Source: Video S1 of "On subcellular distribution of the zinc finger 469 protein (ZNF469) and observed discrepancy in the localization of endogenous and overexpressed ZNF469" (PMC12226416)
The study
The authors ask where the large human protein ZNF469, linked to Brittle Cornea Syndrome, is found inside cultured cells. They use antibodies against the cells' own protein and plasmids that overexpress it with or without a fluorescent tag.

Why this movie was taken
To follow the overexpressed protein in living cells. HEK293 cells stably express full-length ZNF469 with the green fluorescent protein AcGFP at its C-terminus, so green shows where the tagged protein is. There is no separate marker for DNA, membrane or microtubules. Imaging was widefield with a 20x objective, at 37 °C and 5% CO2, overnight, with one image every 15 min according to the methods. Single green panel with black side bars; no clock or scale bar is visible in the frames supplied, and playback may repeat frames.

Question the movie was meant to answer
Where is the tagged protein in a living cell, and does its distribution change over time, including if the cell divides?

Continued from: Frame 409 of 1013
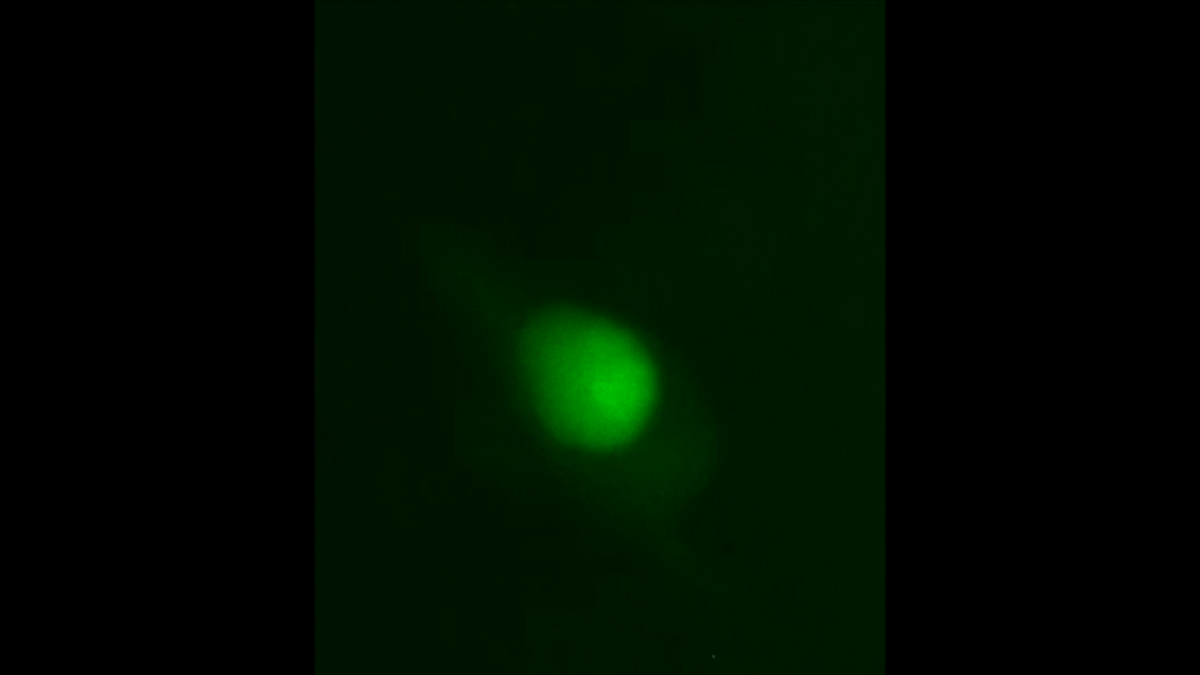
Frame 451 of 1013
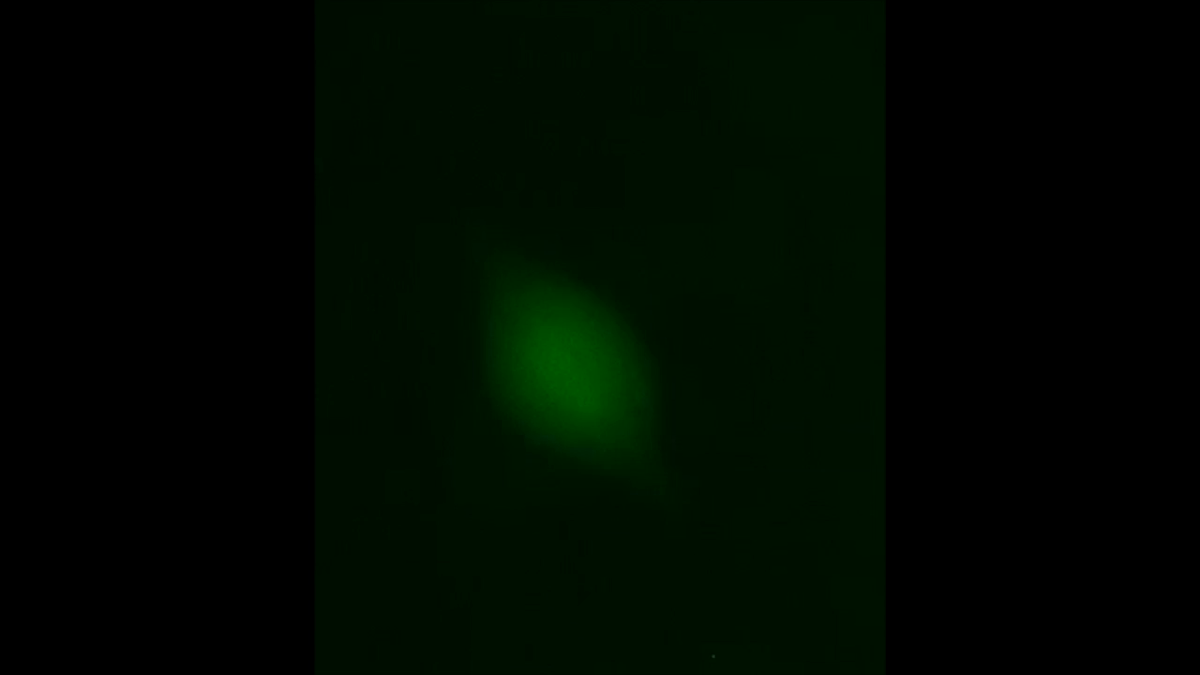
The cell has probably entered mitosis and broken down its nuclear envelope, releasing tagged ZNF469 into the cytoplasm. At first little changes; the presumed nucleus then shifts toward the tail and becomes more evenly oval, still sharply bounded within faint cytoplasm. By the current frame that boundary is gone, and the signal fills a lens-shaped cell, grading smoothly into both tapered ends. The dim skirt has drawn in, as expected if adhesions are releasing and the cortex is contracting before rounding.

Defocus could blur the edge and dim the centre, but the cytoplasm near the tail has brightened although the background fell, and the whole outline has changed, so redistribution fits better. It would also be the best support so far that the bright oval was a nucleus. Most of the protein seems soluble once released: a broad, weak central maximum remains, which could be cell thickness or some chromosome- or spindle-associated protein. No plate or furrow is visible yet, so mitosis remains an inference.

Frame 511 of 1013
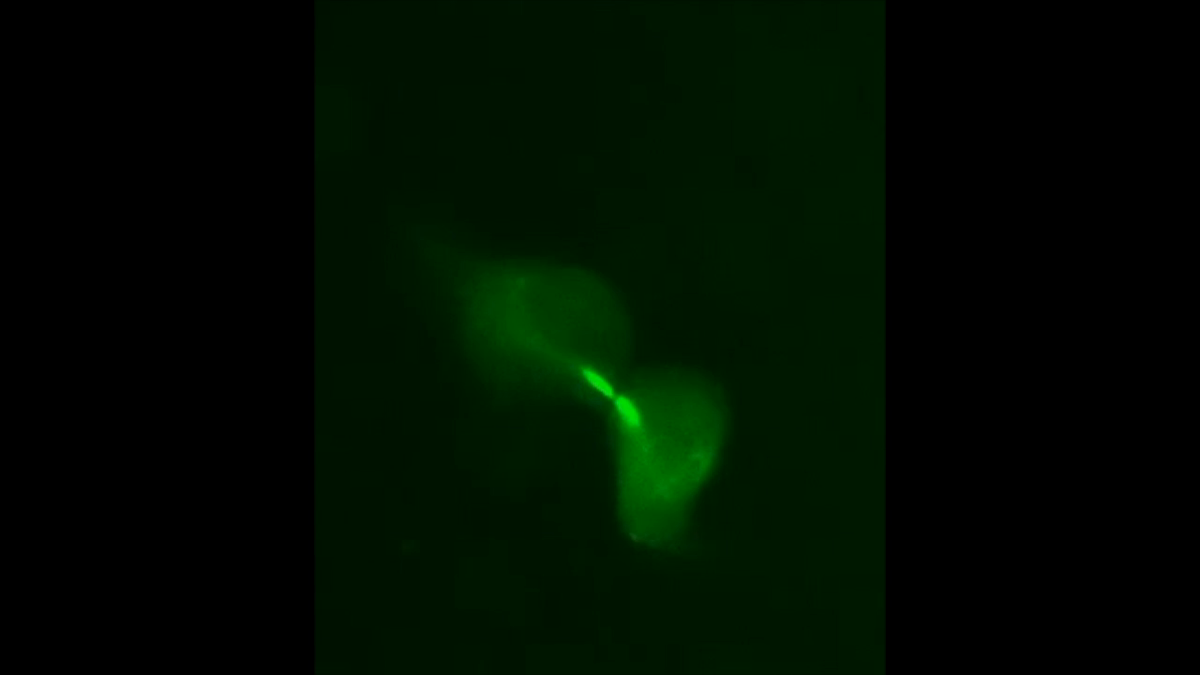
The cell has divided, confirming my mitosis inference, and tagged ZNF469 has become strikingly concentrated in the bridge between the daughters. The cell first lost its tapered ends and rounded up, with a broad central maximum that could be spindle-associated protein or just thickness. Two bodies then appeared, joined by two intense, fraying wedges meeting at a dark gap; anaphase and furrowing fell between recorded images. Their shape and position match compacting central-spindle microtubules, so the protein probably binds these bundles or a partner there. Better focus sharpens them, but cannot explain such local enrichment while the surrounding cytoplasm is dimmer.

By the current frame the wedges have narrowed into short bars on either side of the gap, as expected of maturing midbody arms. In live cells the gap is not antibody exclusion; the dense midbody centre probably lacks the protein. The daughters are re-spreading, one extending a tail. Each contains a rounded, dimmer area beside brighter cytoplasm, possibly a re-forming nucleus not yet refilled with ZNF469. Their brightening follows the background, so it does not prove release from the bridge.

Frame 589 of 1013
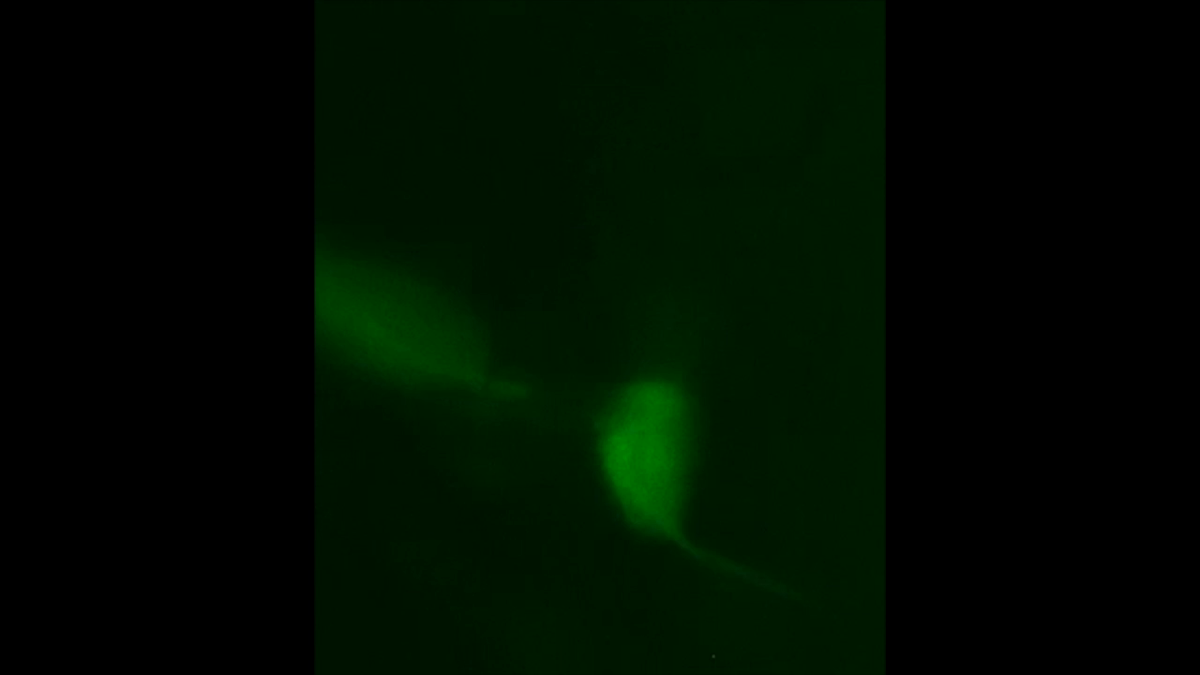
The daughters are pulling apart while their bridge dismantles, and the ZNF469-rich bars go with it. The bars first narrow to needles and the gap between them widens, then both dim and travel with the daughter that had already extended a tail. The far bar has lost bright contact with its own cell, and now only a faint stub remains beside the first daughter, which is leaving the field. Bridge microtubules have probably been thinned and cut on the second daughter's side; in HeLa cells, ESCRT-III recruits spastin to cut them, well before the membrane is cut (PMC10908825). The bars lose about two thirds of their signal even though the image as a whole has brightened, so local loss is likely, though late blur adds to it. The second daughter's own brightening follows the background and need not reflect protein from the bridge. A faint veil now spans the space between the stub and the second daughter, so a membrane link could remain and abscission is not proven.

The second daughter now has a long thin tail pointing away from its sister, suggesting adhesion-based traction. The dim rounded areas are no longer distinct; ZNF469 may be re-entering nuclei, but shape and focus changes could also hide them.

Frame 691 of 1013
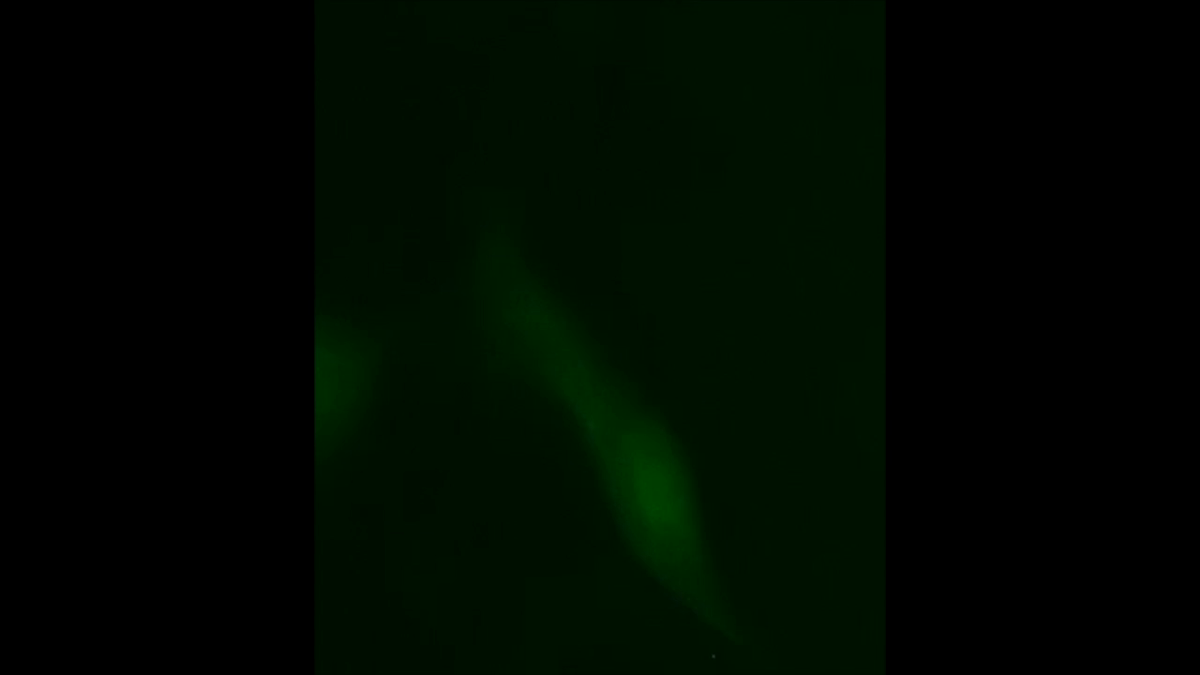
The surviving daughter in view is re-spreading into a long, bipolar interphase-like cell, and the sisters now look fully separate. The bridge remnant disappears as the first daughter rounds and leaves the field. Its sister sends a faint, broad veil into the old bridge zone, reaching almost to the departing cell's edge, then turns it into a lamella that swings away. With the opposite tail still present, the body lengthens between two ends, probably through actin protrusion and adhesion tension. Midway the space between the sisters falls to background, about two hours after the bridge first appeared, which strengthens the case for abscission. The first daughter's facing edge later tapers toward its sister.

Tagged ZNF469 remains throughout the cytoplasm and reaches the new lamella. Midway, a bright patch with fine streaks lies at the lamella's base, and a thin line crosses the first daughter. These could be microtubule bundles, echoing the bridge, but membrane folds or nuclear grooves are possible. The final soft oval may be nucleus or just thickness; no sharply bounded nucleus has returned, so my proposed re-entry is unsupported. Late dimming includes the background.

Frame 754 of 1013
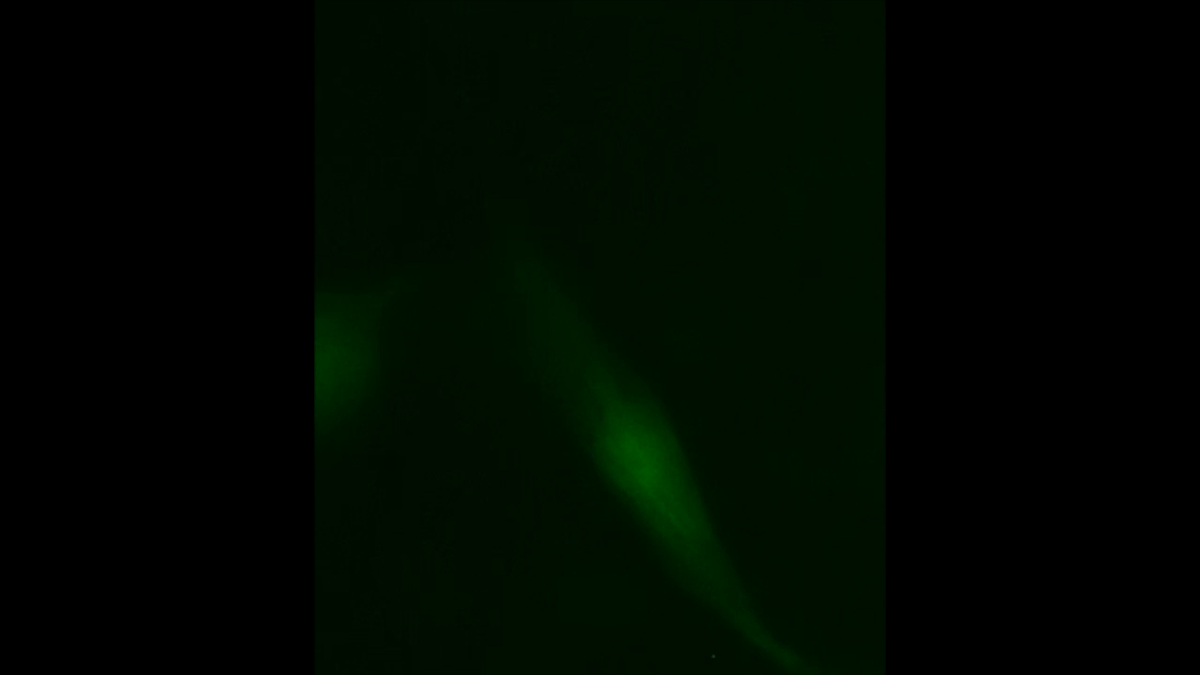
The daughter is stretching further along its long axis, and tagged ZNF469 now shows as fine lengthwise streaks. The cell first shifts little while its tail creeps outward. The tail then reaches the field's edge as a stronger strand and the opposite lamella narrows and fades, before the thick centre edges back toward that lamella. Adhesions at both ends are probably holding the cell under tension.

The brightest streak runs from the central body toward the tail and holds its place before blurring, with a fainter line along one flank. Better focus and higher overall brightness help reveal them, but their alignment suggests ZNF469 on microtubule bundles, as proposed for the bridge. Actin cables, membrane folds or a nuclear groove remain possible. A faint oval with a slightly dimmer middle appears before the streaks and may be the nucleus; ZNF469 still shows no clear nuclear enrichment.

The other daughter, still partly visible at the edge, already had a tapered edge facing its sister and now draws it out into a thin, pointed process. The space between the cells had been clear before this, so a new protrusion is likely, though a surviving thread too faint to see cannot be excluded.

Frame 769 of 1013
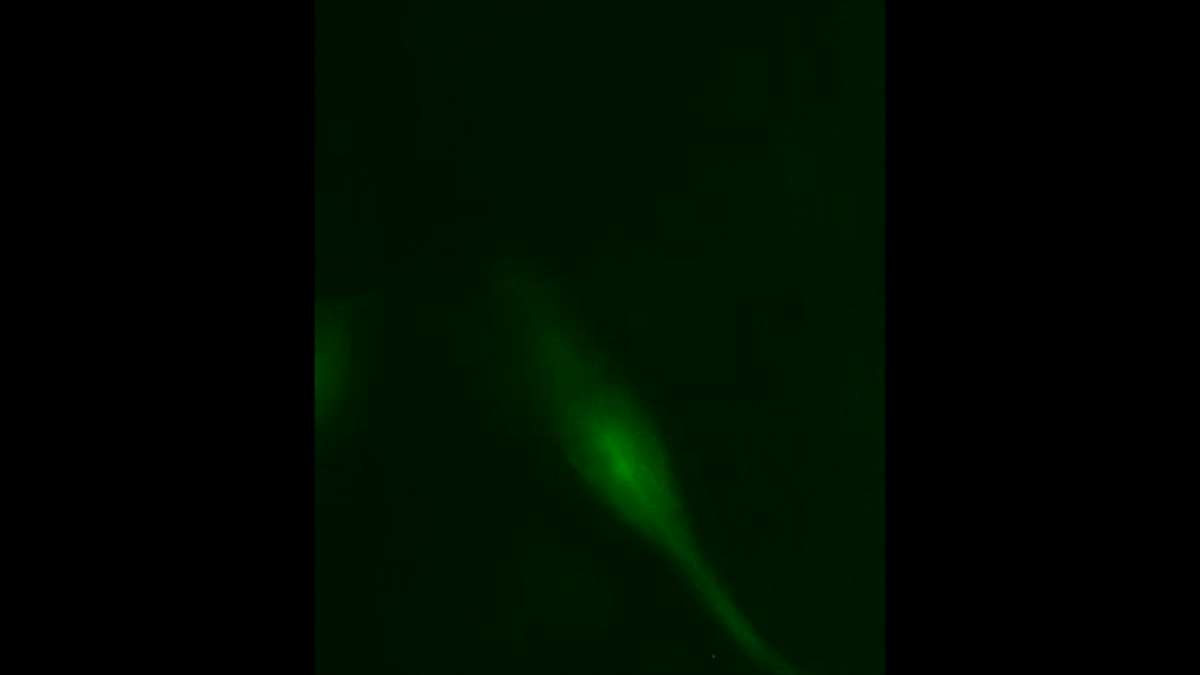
The daughter is drawing its thick centre away from the tail, probably as actomyosin contraction pulls cytoplasm forward while the tail tip stays held beyond the field. The body moves a little toward the lamella's side and becomes a compact, shouldered spindle, and the once broad taper behind it narrows abruptly into a thin strand. The lamella does not advance with it; its faint end even looks shorter, so this is more a redistribution of cell volume between two ends than clear forward migration.

Tagged ZNF469 is now brightest in a short, lengthwise streak in the body's centre, with fainter lines running toward the tail. The whole image has brightened, background included, but the streak stands out from its surroundings, so sharper focus or local enrichment is likely. Bundled microtubules near the nucleus would fit, as would a nuclear groove packed with cytoplasm; a sharply bounded, ZNF469-rich nucleus is still absent.

The sister's body retreats past the edge, but its pointed process remains as a fine, shorter line directed toward this cell. It is therefore probably a protrusion still holding the dish as the sister leaves, and it does not visibly join the two cells.

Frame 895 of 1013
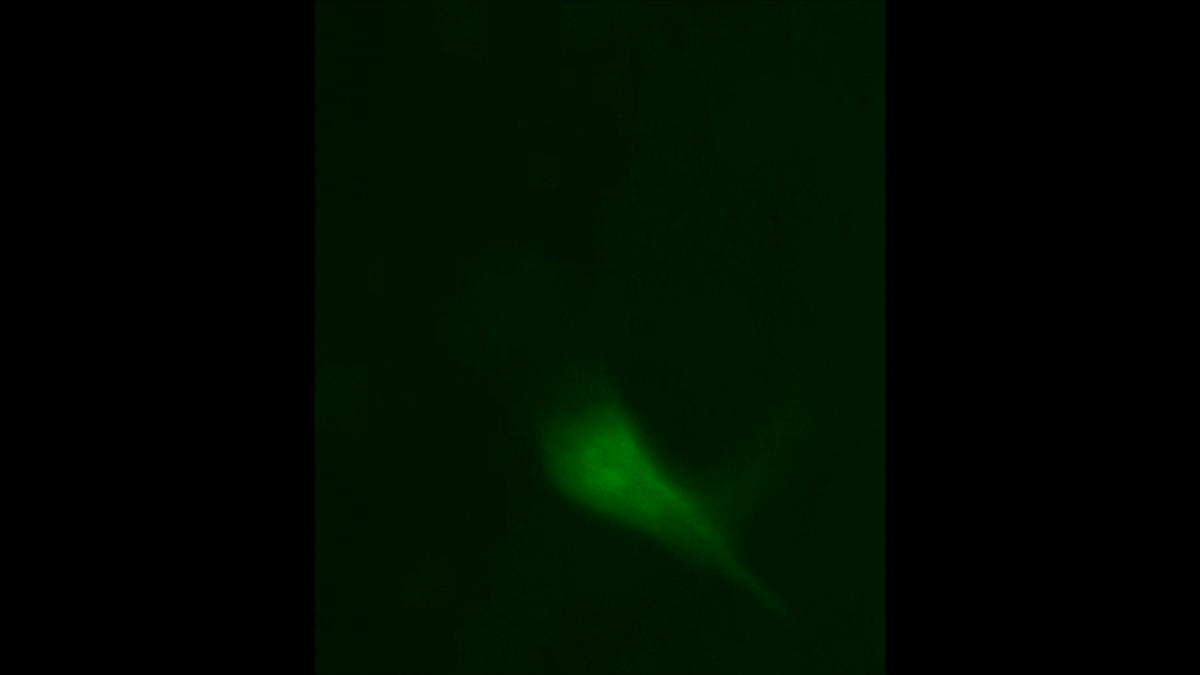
The daughter is giving up its stretched, bipolar form and becoming a wedge, probably because adhesions are weakening at both ends. The old lamella withdraws first and does not return when overall brightness recovers, leaving at most a faint rounded veil, so true retraction is likely. The tail then swings to a shallower angle and its visible tip comes into the field and shortens, consistent with actomyosin drawing in a slipping attachment. The body itself moves little, while a dim fan appears beside the neck; this may be a new lamella, or a faint neighbour.

The central streak of tagged ZNF469 soon blurs out, but a sharp line later runs from the body into the tail even while the cell is dim. This again suggests microtubule bundles, though a folded membrane edge or thick ridge could look similar. A small ring with a darker centre briefly appears in the body, perhaps perinuclear cytoplasm or nuclear structure, then gives way to a diffuse bright zone. Clear nuclear refilling is still not shown. The sister has left view.

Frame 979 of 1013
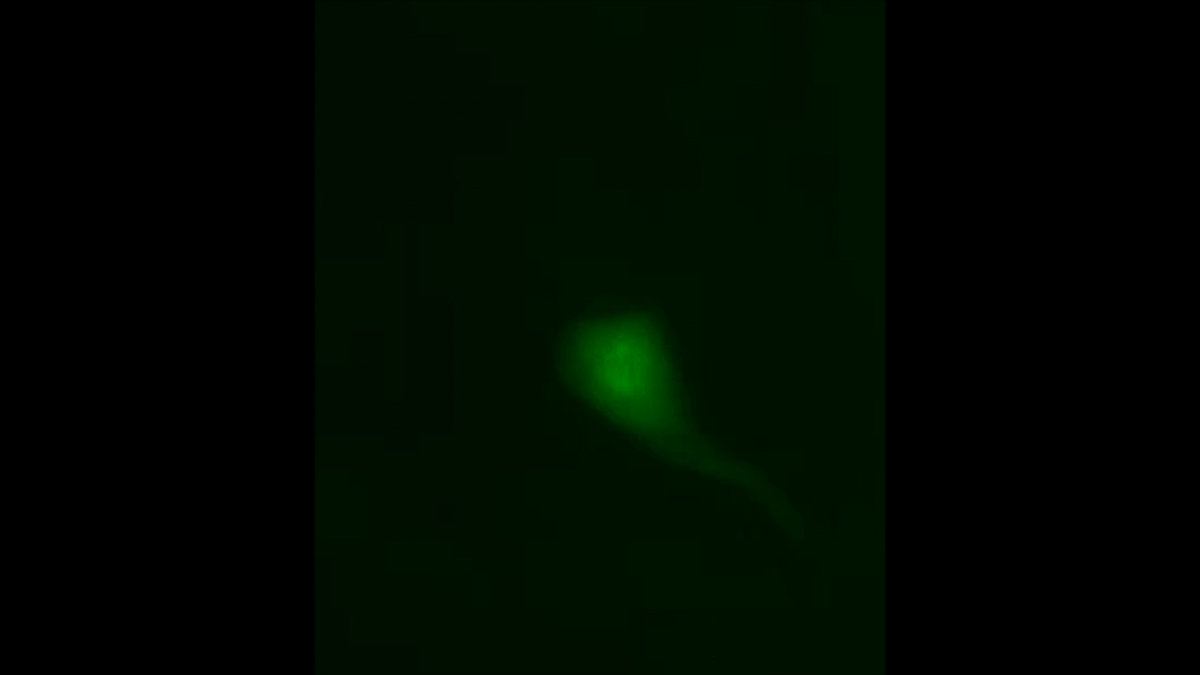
The daughter is now migrating away from its tail, having replaced its two-ended stance with a broad front and a trailing process. At first the body stays put while the tail bends and its visible tip reaches farther out. The body then advances toward the zone the old lamella had vacated, its front flattens, and the tail thins and curves. Its tip is drawn up last and fastest, which suggests that actomyosin pulls in the rear as its adhesions slip. I took the wedge shape as weakening at both ends; repolarisation fits better.

A small ring of tagged ZNF469 with a darker centre appears clearly in the sharpest image, and a similar elongated zone with a faint dark core returns later. Its recurrence favours a real structure: perhaps perinuclear protein, or a nucleus with a nucleolus that excludes it. The signal still grades into bright cytoplasm, so the sharply bounded, pre-division pattern has not returned. The flank line is lost as the image softens, so bundle disassembly is not shown.

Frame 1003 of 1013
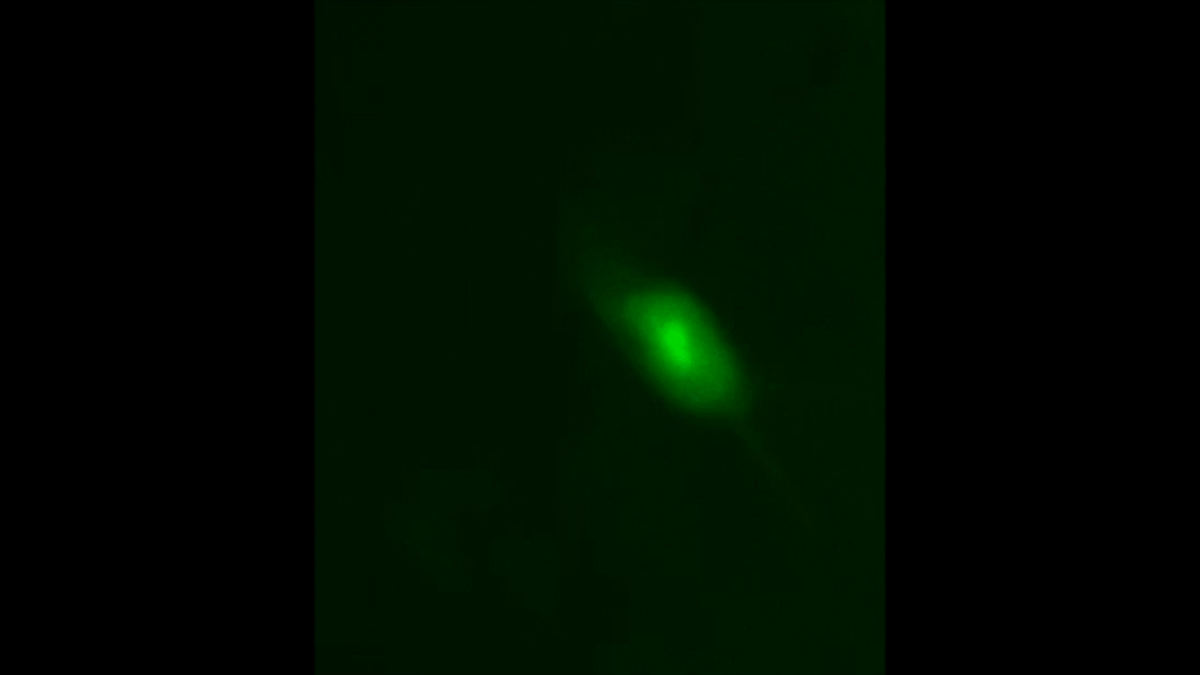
The daughter stops advancing away from its tail and becomes two-ended again. After a still start, its flat front rounds up. The body then shifts sideways and slightly back toward the tail, which thins and straightens while its tip stays nearly in place. A faint veil spreads from the opposite end and the body elongates between the two, probably through a new lamella pulling against a surviving rear adhesion. The migration I inferred last time was therefore brief.

Tagged ZNF469 gathers into a short central bar that travels with the body. It stands out even while the image is dim, so this is probably a local accumulation or thick fold; the final brightening includes the background. By the end a smooth, bright oval lies within much fainter cytoplasm, with the bar inside its outline. This resembles the pre-division pattern and is the best hint so far that ZNF469 is refilling the nucleus. A thick, contracted body with perinuclear protein above or below the nucleus could look the same, so re-entry remains unproven without a DNA marker.

